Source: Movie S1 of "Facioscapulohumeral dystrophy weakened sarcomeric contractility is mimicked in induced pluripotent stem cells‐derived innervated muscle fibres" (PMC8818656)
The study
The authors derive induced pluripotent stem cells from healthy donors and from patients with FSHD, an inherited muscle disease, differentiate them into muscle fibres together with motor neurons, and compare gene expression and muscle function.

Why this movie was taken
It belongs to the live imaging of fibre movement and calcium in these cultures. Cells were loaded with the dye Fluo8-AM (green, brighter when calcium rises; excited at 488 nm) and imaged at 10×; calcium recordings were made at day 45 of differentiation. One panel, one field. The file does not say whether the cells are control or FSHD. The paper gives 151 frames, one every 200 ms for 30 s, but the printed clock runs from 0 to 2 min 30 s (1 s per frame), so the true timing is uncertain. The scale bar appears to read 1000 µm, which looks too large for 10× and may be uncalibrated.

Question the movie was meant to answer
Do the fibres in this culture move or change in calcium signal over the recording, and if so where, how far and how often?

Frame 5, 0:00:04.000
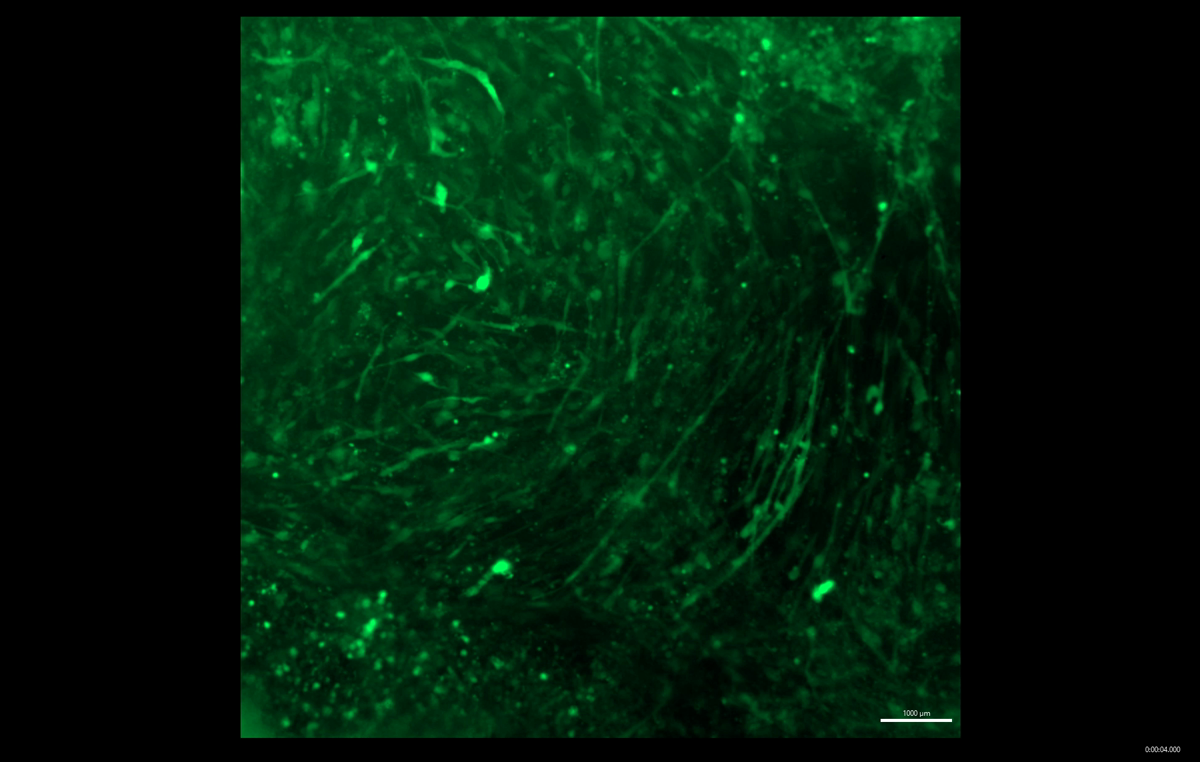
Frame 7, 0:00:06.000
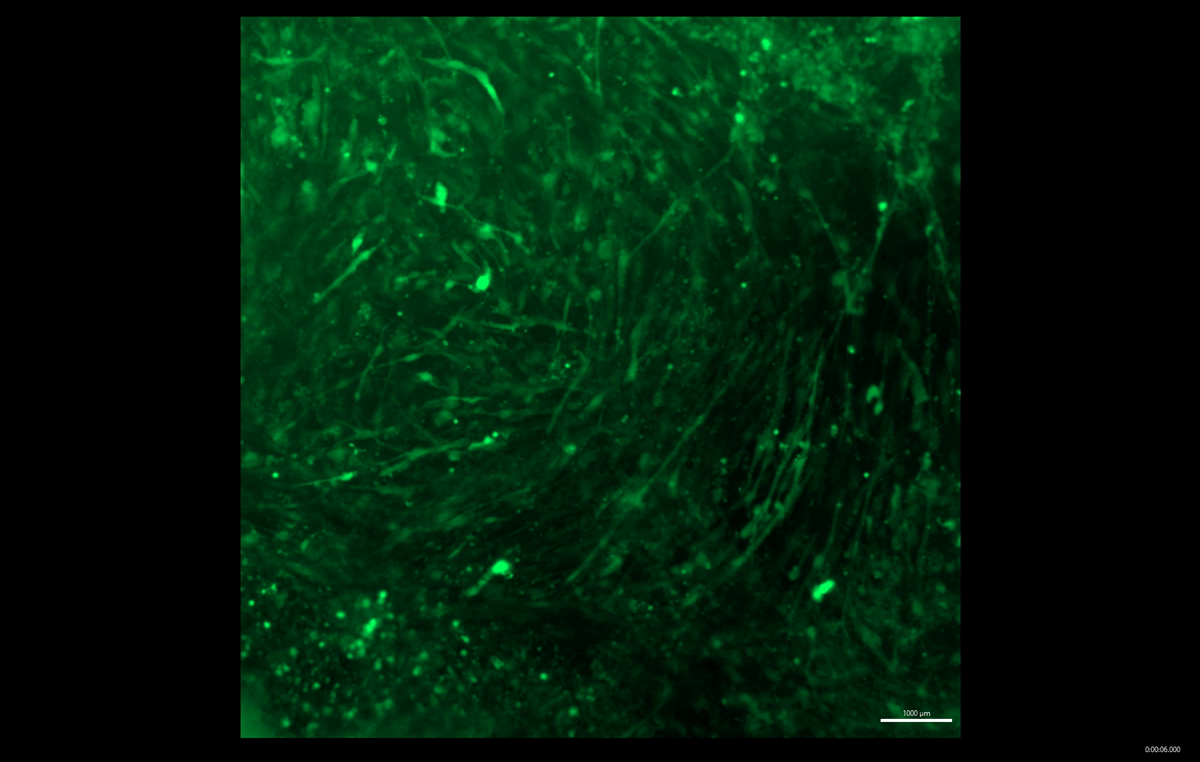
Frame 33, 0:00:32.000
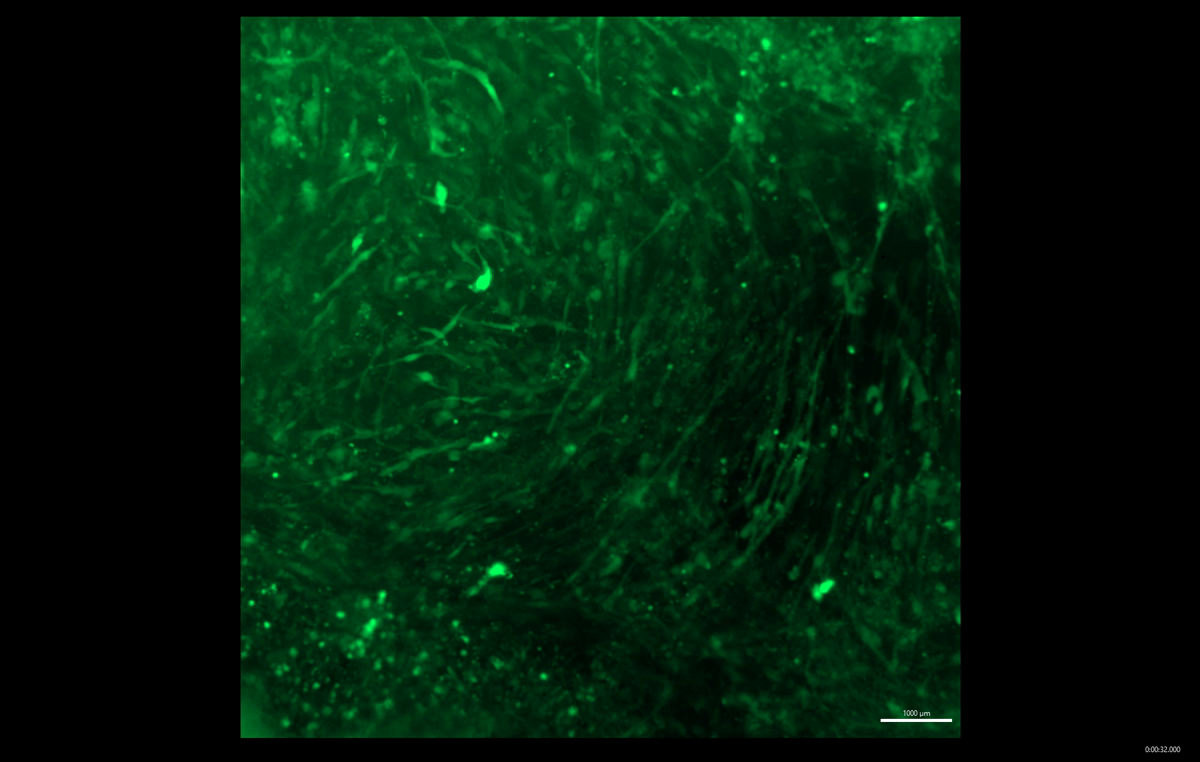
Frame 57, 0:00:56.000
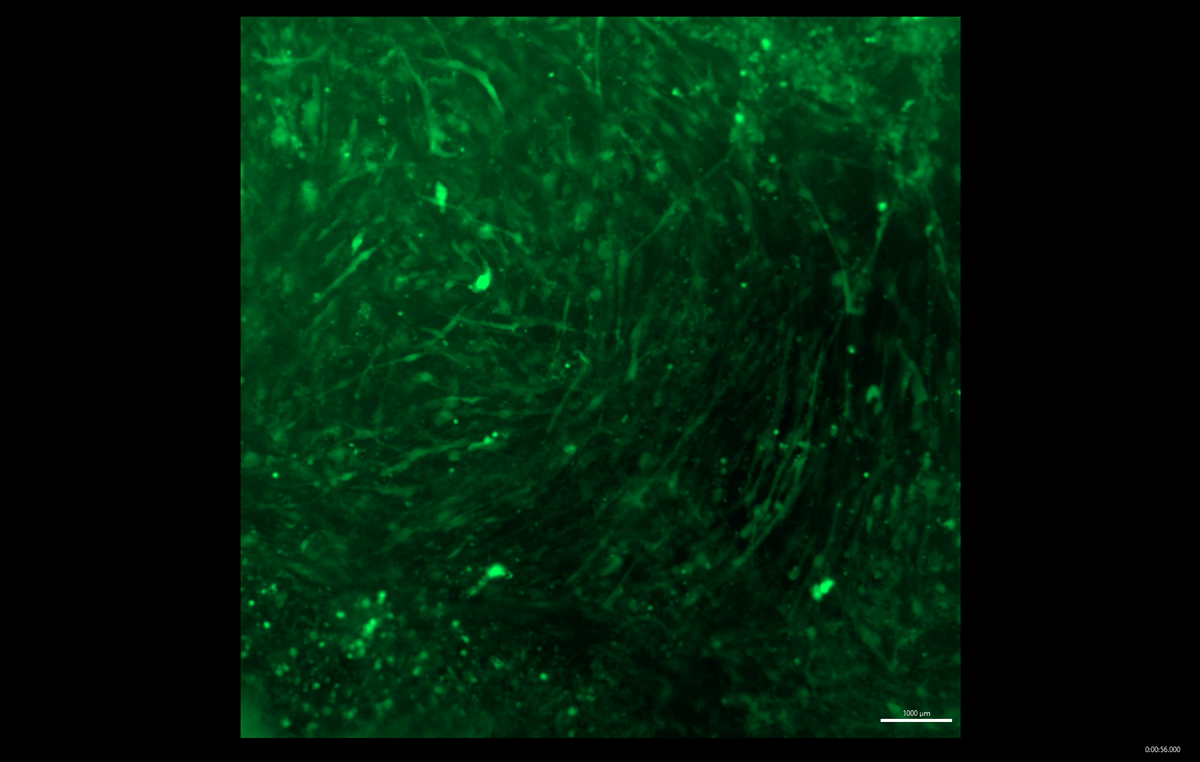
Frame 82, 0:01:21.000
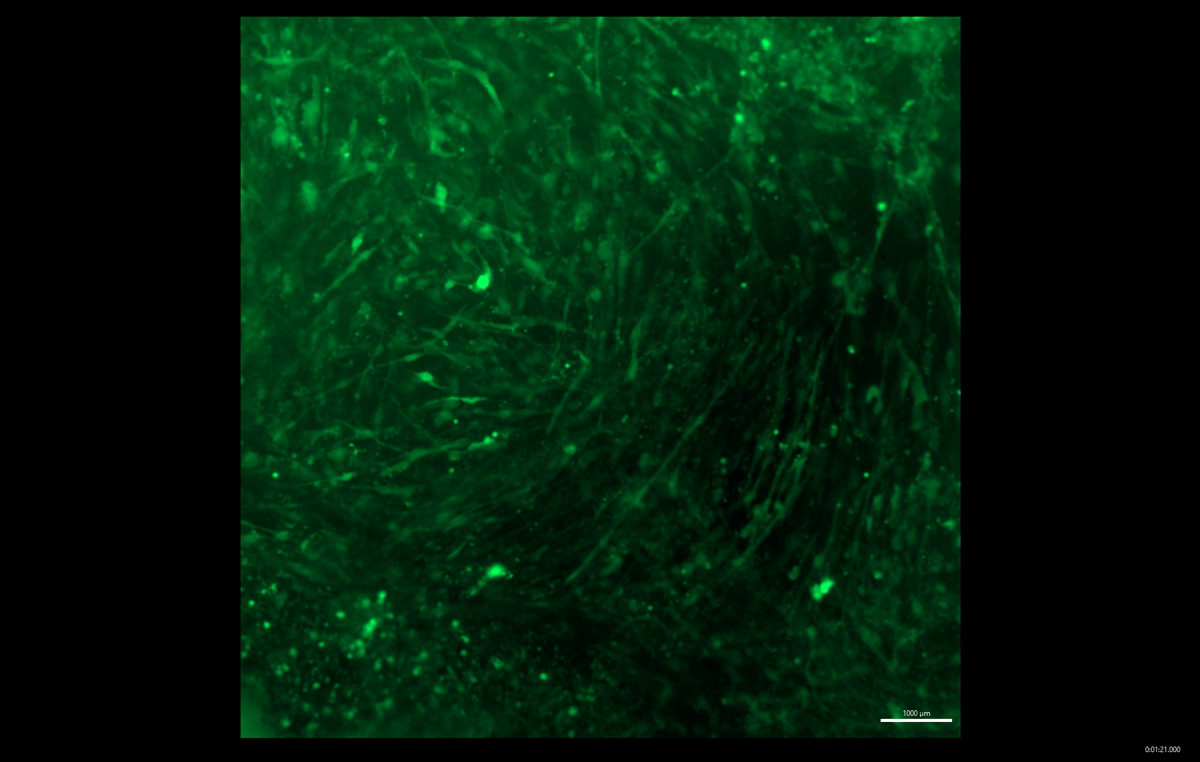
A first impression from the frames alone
Multi-strand unit releases calcium rhythmically about 26 times with no visible shortening. Seen: neighbouring strands brighten together and fade over several frames (lit in frames 5, 18, 43, 61, 73, 91 and 108, dimmer between), while bright spots on the bundle stay in place. The notes count 26 events with a mean interval of 5.8 frames. Established: a calcium transient in coupled skeletal muscle should produce shortening or force. Inference: contraction may be isometric (ends fixed), too weak, or missing because sarcomeres are immature. In a disease-model assay this matters, because calcium activity could not then stand in for contraction.

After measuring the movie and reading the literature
A muscle strand's calcium pulses without visible shortening
In one culture of human stem-cell-derived cells, one branching strand brightens with calcium 26 times in near-regular rhythm, and no shortening of it can be seen, although the measurements cannot exclude a small movement that rises and falls exactly with the calcium.

What is missing comes first. There is one movie, no stain, no force measurement, and no statement of whether the cells are control or FSHD. The needed test, injecting a contraction that decays with the calcium, was not run, so the limit on movement is weaker than a fit alone suggests.

Muscle normally shortens or pulls when calcium rises. In this culture one strand brightens 26 times, by about 45%, every 5.8 +/- 0.65 frames. Seven parts of it rise together, correlating at 0.97-0.99, partly because the pixels were grouped by correlation. Other active cells nearby keep different rhythms. The image of what lights up is a strand that splits and rejoins. I read it as one branched or fused myotube, but overlapping fibres sharing a nerve input remain possible.

No shortening is visible: a kymograph along about 280 pixels of the strand shows straight bands. Over 25 of the 26 events, a fit gives a longitudinal shift of 0.012 +/- 0.006 pixel, and a strain whose sign is opposite to shortening; shortening of 0.5% and 1% added at the peak frame was recovered. Most inactive spots beside the strand stay still (37 spots, median 0.02 pixel).

Some measurements go against perfect stillness. The strain and sideways terms differ from zero by 3-9 standard errors; one tile moves 0.24 pixel sideways; spots on the strand shift by up to 0.9 pixel at peaks; and 4 of 37 neighbouring spots exceed 0.1 pixel. Mixed directions suggest a brightness effect, but that is inference. Compression or slow sampling could also hide a brief twitch.

The cause is untested. Poor sarcomeres and attachment along the fibre would look alike. The same group's protocol paper reports contracting fibres with Z-lines, and the source shows striated titin, so immaturity cannot be assumed.

Calcium without contraction is known: in a 2015 study human myotubes with clear stimulated calcium rises did not contract. What remains new is one spontaneous, rhythmic example in an iPSC muscle and motor-neuron culture. The source paper reports calcium release and contraction lengths, but its Figure 5 shows another field and does not describe this strand. A spot-linking test gave larger extents in the real movie than in a motionless one (4.2 against 2.1 pixels), so it gives no ground for questioning the published lengths.

Verdict: observation confirmed as "no visible shortening", explanation open, one new example of a known kind.

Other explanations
1. Small contraction tracking the calcium, absorbed by the fit or mistaken for brightening. For: spot shifts up to 0.9 px on the strand, 3-9 SEM fit terms. Against: mixed directions, lengthening sign, little drag of most neighbours. 15-20%. 2. Brief twitch missed between frames. For: possible if frames are 1 s apart as printed. Against: 26 events and calcium high for 3-4 frames. 15%. 3. Compression hides sub-pixel motion. For: frame differences alternate 0.7/1.1 and 24-45% of pixels are identical between frames. Against: no 16x16 block frozen; slow drift survives. My injections came after decoding, so this is not tested. 5-10%. 4. Not muscle. Against: width, branching, slow decay; no stain. 10%. 5. Several fibres driven by one motor neuron. For: contractions in this protocol are blocked by bungarotoxin and TTX. Against: active strands appear to join, though at 10x joining and overlap look alike. 25%. 6. Focus or motion causing the brightness change. Against: neighbours change only 3-4% and most nearby spots stay put. <3%.

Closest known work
Nearest opened: PMC4545874: about half of human primary myotubes gave stimulated calcium rises and none contracted, even with 4-CmC. Same: calcium rise without contraction in human myotubes. Differs: primary cells, evoked, no motor neurons. Left as new: only one example of spontaneous, rhythmic release without visible shortening in an iPSC muscle and motor-neuron culture. PMC7349825 (opened): same group's protocol; spontaneous contraction, Fluo8 transients, Z-lines; no still-but-active fibre in passages read. PMC4650824 (opened): untrained C2C12 do not contract to light. PMC3534077 (opened): stimulated C2C12 with Fluo-8, about 80% contract. PMC8776910 (opened): conventional myotubes contract little or not at all. PMC5593883 (opened): optically evoked global calcium transients; no matching statement in passages read. PMC12820078 (opened): impaired stimulated contractility in FSHD myotubes. PMC12074006, PMC4672046, PMC7712960, PMC5095645: search abstracts only.

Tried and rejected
Headline limit of 0.2% shortening: withdrawn, because the calcium term may absorb motion with the calcium's time course and the matching injection was not run. On-strand spot centroids as motion: not accepted, mixed directions and brightness bias, but not disproved. Transverse peak-frame shift as real movement: not accepted, undecided. Gaussian spot fitting gave no output. Propagation along the strand: not resolvable. Shifts in um: scale bar unreliable. Control or FSHD: not stated. Spot-linking as evidence against Figure 5C: rejected.

